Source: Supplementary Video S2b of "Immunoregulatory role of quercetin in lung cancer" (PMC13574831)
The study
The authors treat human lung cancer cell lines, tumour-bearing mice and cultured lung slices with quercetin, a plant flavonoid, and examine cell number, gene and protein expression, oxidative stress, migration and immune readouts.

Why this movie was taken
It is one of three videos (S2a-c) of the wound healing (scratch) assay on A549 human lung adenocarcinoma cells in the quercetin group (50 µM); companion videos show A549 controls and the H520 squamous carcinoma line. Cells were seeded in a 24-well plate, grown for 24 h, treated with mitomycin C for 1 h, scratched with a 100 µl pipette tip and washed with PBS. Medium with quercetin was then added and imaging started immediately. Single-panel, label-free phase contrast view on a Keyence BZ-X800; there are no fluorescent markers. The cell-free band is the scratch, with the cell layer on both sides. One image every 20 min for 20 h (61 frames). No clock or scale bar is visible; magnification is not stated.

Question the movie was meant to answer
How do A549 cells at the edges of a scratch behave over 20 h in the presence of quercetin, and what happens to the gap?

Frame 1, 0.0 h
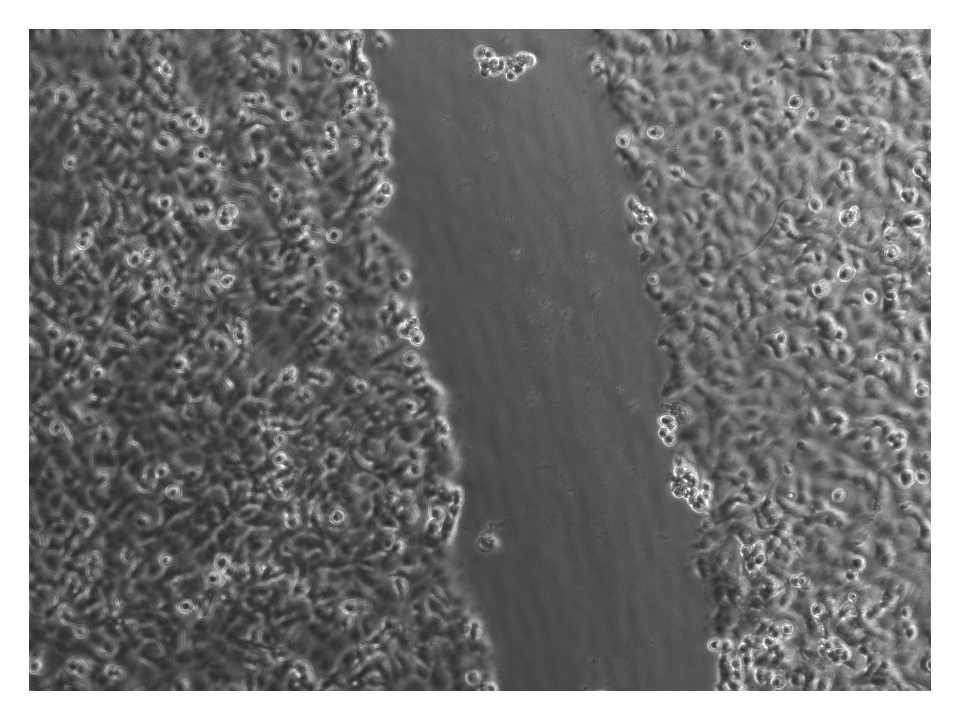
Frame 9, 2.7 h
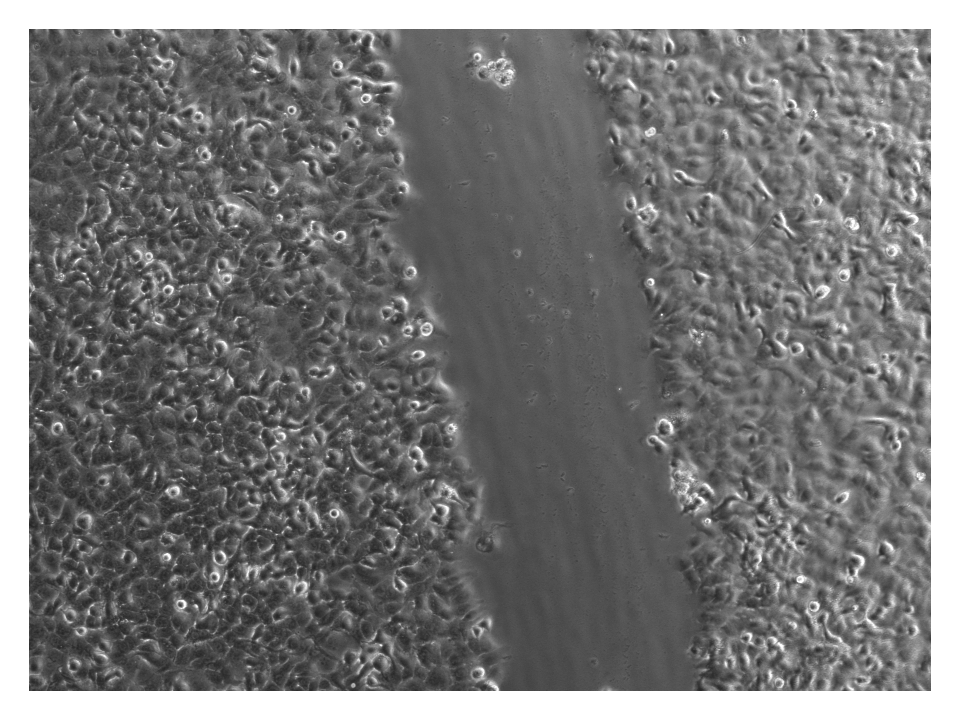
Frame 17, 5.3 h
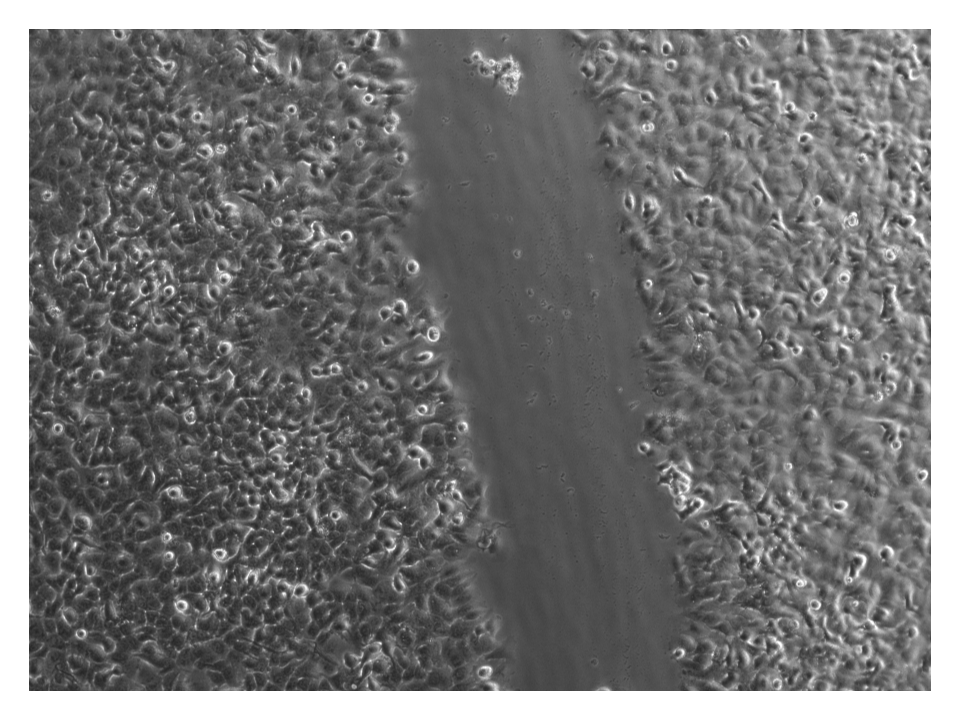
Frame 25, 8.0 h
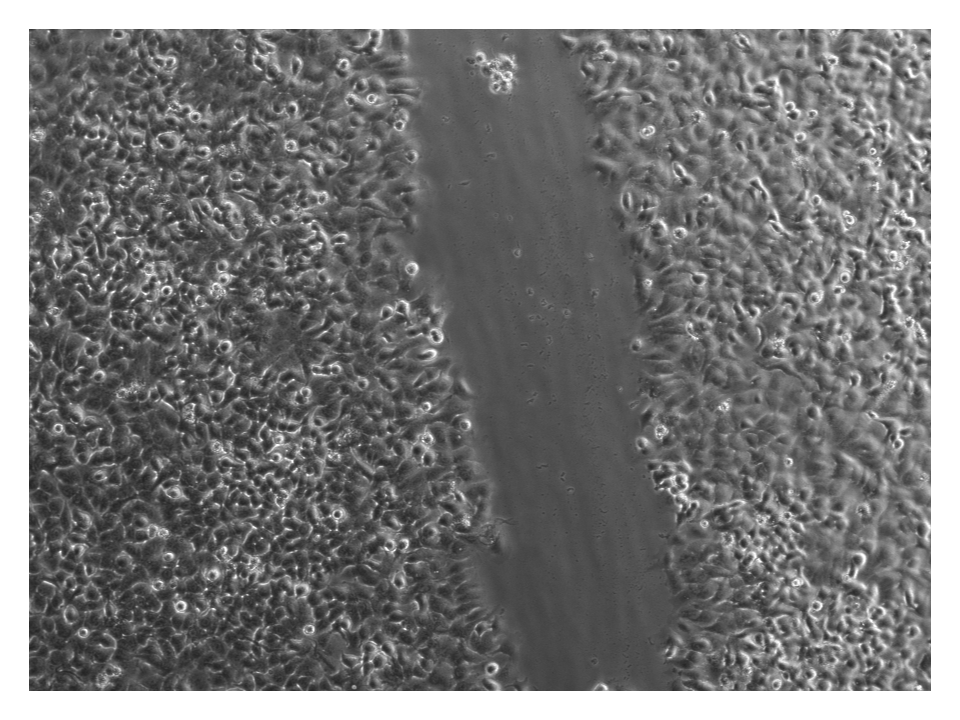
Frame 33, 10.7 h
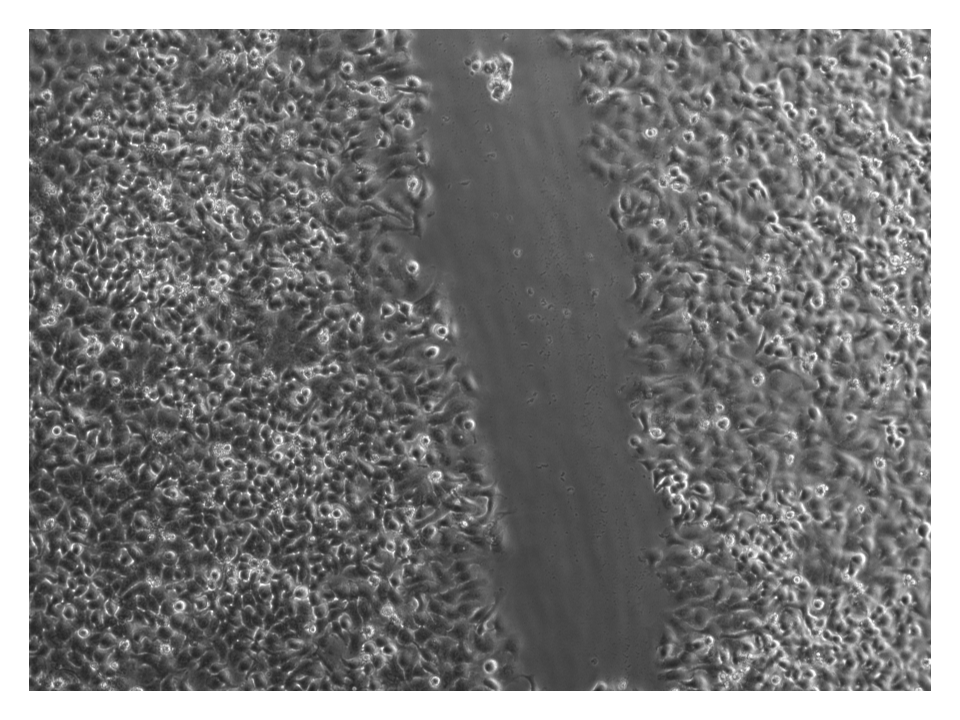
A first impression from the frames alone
Interior landmarks hardly move while the edge advances, so closure may come from spreading of the front rows. Several recognisable structures in the left sheet (the smooth rosette patch, a bright doublet beside it, single round cells) keep nearly the same positions for many hours while the margin gains ground. The edge rows meanwhile become flatter, longer and less dense. This suggests (inference) that movement does not reach far into the sheet and that closure relies on thinning of the front rows, which has a natural limit and would yield a decelerating, self-terminating advance like the one seen. It weakens the notes' suggestion that many rows behind are drawn along. Rounded cells may sit on top of the layer and be poor tracers.

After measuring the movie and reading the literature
Only the front few cell rows move much
When a scratched sheet of lung cancer cells closes its gap, the movement into the gap over 20 hours is largely confined to the front few rows of cells, in two control and two quercetin movies that could be measured in full, so this is not specific to the drug.

First the limits. Cell area per row was not measured, so spreading of front cells is inferred; a dark-blob count meant to test it fell at only 2 of 4 quercetin edges from frame 9 and responds weakly to a known stretch. The drug comparison rests on two movies per group.

What is seen is firm. The scratch floor stays within about 2 px. Against it, 4 of 4 interior landmarks, including the smooth rosette and the doublet, moved no more than 5 px toward the gap from frame 9 to 61, while edge cells moved 8 to 48 px (the largest track ends with a poor match). Texture velocimetry agrees: cells starting in the first 15 px travelled 30 and 26 px on the two sides, those 100-130 px back only 2-3 px. The decay length is about 40 px, a few rows, possibly smeared by 33 px windows. A false zero is unlikely, since small shifts added to real frames were recovered in the interior and longer lags agree. Deep cells jiggle without clear direction.

Rows behind are not inert. Cells 35-65 px back moved at 37-69% of front speed until 15 h, and late on the right side those 65-100 px back reached 72%. So 'interior hardly moves' holds beyond about 100 px, and 'only the first row' would be wrong.

The same profile appears on 8 of 8 edges in four movies, two control and two quercetin. In S1a and S2a it holds early; late in control S1a motion reaches deep. It is therefore no quercetin signature.

The gradient implies about 40% local extension at the front. That closure ends because thinning is used up is doubtful: 3 of 4 control edges stretched more than all four quercetin edges and still moved faster at the end. The fourth control edge did not, slowing ratios overlap between groups, and the main movie's left sheet is denser than controls. Quercetin edges also had shorter decay lengths, 4 of 4 below 4 of 4 controls, so I withdraw an earlier claim that depth was unchanged. Why the fronts slow is untested.

The paper text and legends report gap area at end points, with no depth profile; Fig. S8 shows outlines; main Fig. 5 could not be opened. The phenomenon is known: DA3 motion maps show faster, larger front cells and a growing displacement gap, and mitomycin-treated MDCK strips a still rear with a thinning, moving front. What remains new is only this cell line and drug.

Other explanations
1. Stage drift or repeated frames: rejected (2, 14). 2. PIV biased to zero in the interior: under 5% (23). Loose cells on top hiding basal motion: about 10%, not excluded by any test run here. 3. Whole sheet drawn along: rejected over the full run (20); local following of about the front five rows is seen (24), and late in S1a following is deep (26). 4. Spreading reserve exhausted: about 20%; 3 of 4 control edges against it, one (S1c right) not. 5. Loss of front motility under quercetin, with or without cell damage: about 50%, mechanism not tested. Late/early front speed is 0.25, 0.26, 0.46, 0.22 in quercetin and 0.44, 0.37, 0.63, 0.57 in control (from 24): they overlap, so S2c left slowed less than both S1b edges. 6. Slow backward mobilisation: fitted length lengthens between halves from 40 to 60 px left and 35 to 47 right, partly because the front slows; clearer in S1b and S1c left (24). 7. Initial density: the main movie's left interior is denser than controls by blob count (about 44 vs 31-37 per 10^4 px2), which alone could slow and shallow the motion. 8. Residual division at the front: unlikely with mitomycin C (27), untested.

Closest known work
Nearest: PMC3435317 (opened, 35, 39), DA3 cells: untreated front cells are faster, larger and more elliptical than those behind and build a growing displacement gap over distant cells; the authors found that cell growth alone could not account for that gap, which also cautions against thinning as the sole cause here. Same observation and method; differs in cell line, in treatment (HGF/SF), and in roughly constant untreated velocity. PMC5990758 (opened, 36), MDCK strips with mitomycin C: far from the front velocity zero and density initial, near the front density down and velocity up; backward waves; velocity set by density rather than by distance or passive stretching. Differs in cell line, range and sustained motion. PMC3056603: tried, not available (38). PMC6976598: abstract only. Left as new: only the A549-with-quercetin depth profile, a new cell line and drug for a known pattern; none found in searches (30, 33, 37).

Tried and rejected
My first draft said quercetin leaves the depth of the moving zone unchanged. Withdrawn: fitted lengths do not overlap (44, 38, 42, 44 px quercetin; 59, 50, 66, 56 control), although half-depths do (47, 43, 49, 40 vs 49, 54, 65, 44) (24). Dark-blob counting as a density measure: weakly sensitive (25) and inconsistent on quercetin edges (23). Gap width from the mask: biased by halo and floor debris (13), edge speed per window too noisy (0.25 vs 1.72 px/frame, 19), so slowing was judged from PIV. Interior PIV in controls is sometimes outward by up to 6 px (20), unexplained. S1a and S2a used only for shape of profile (8, 11, 26). H520 movies not opened.

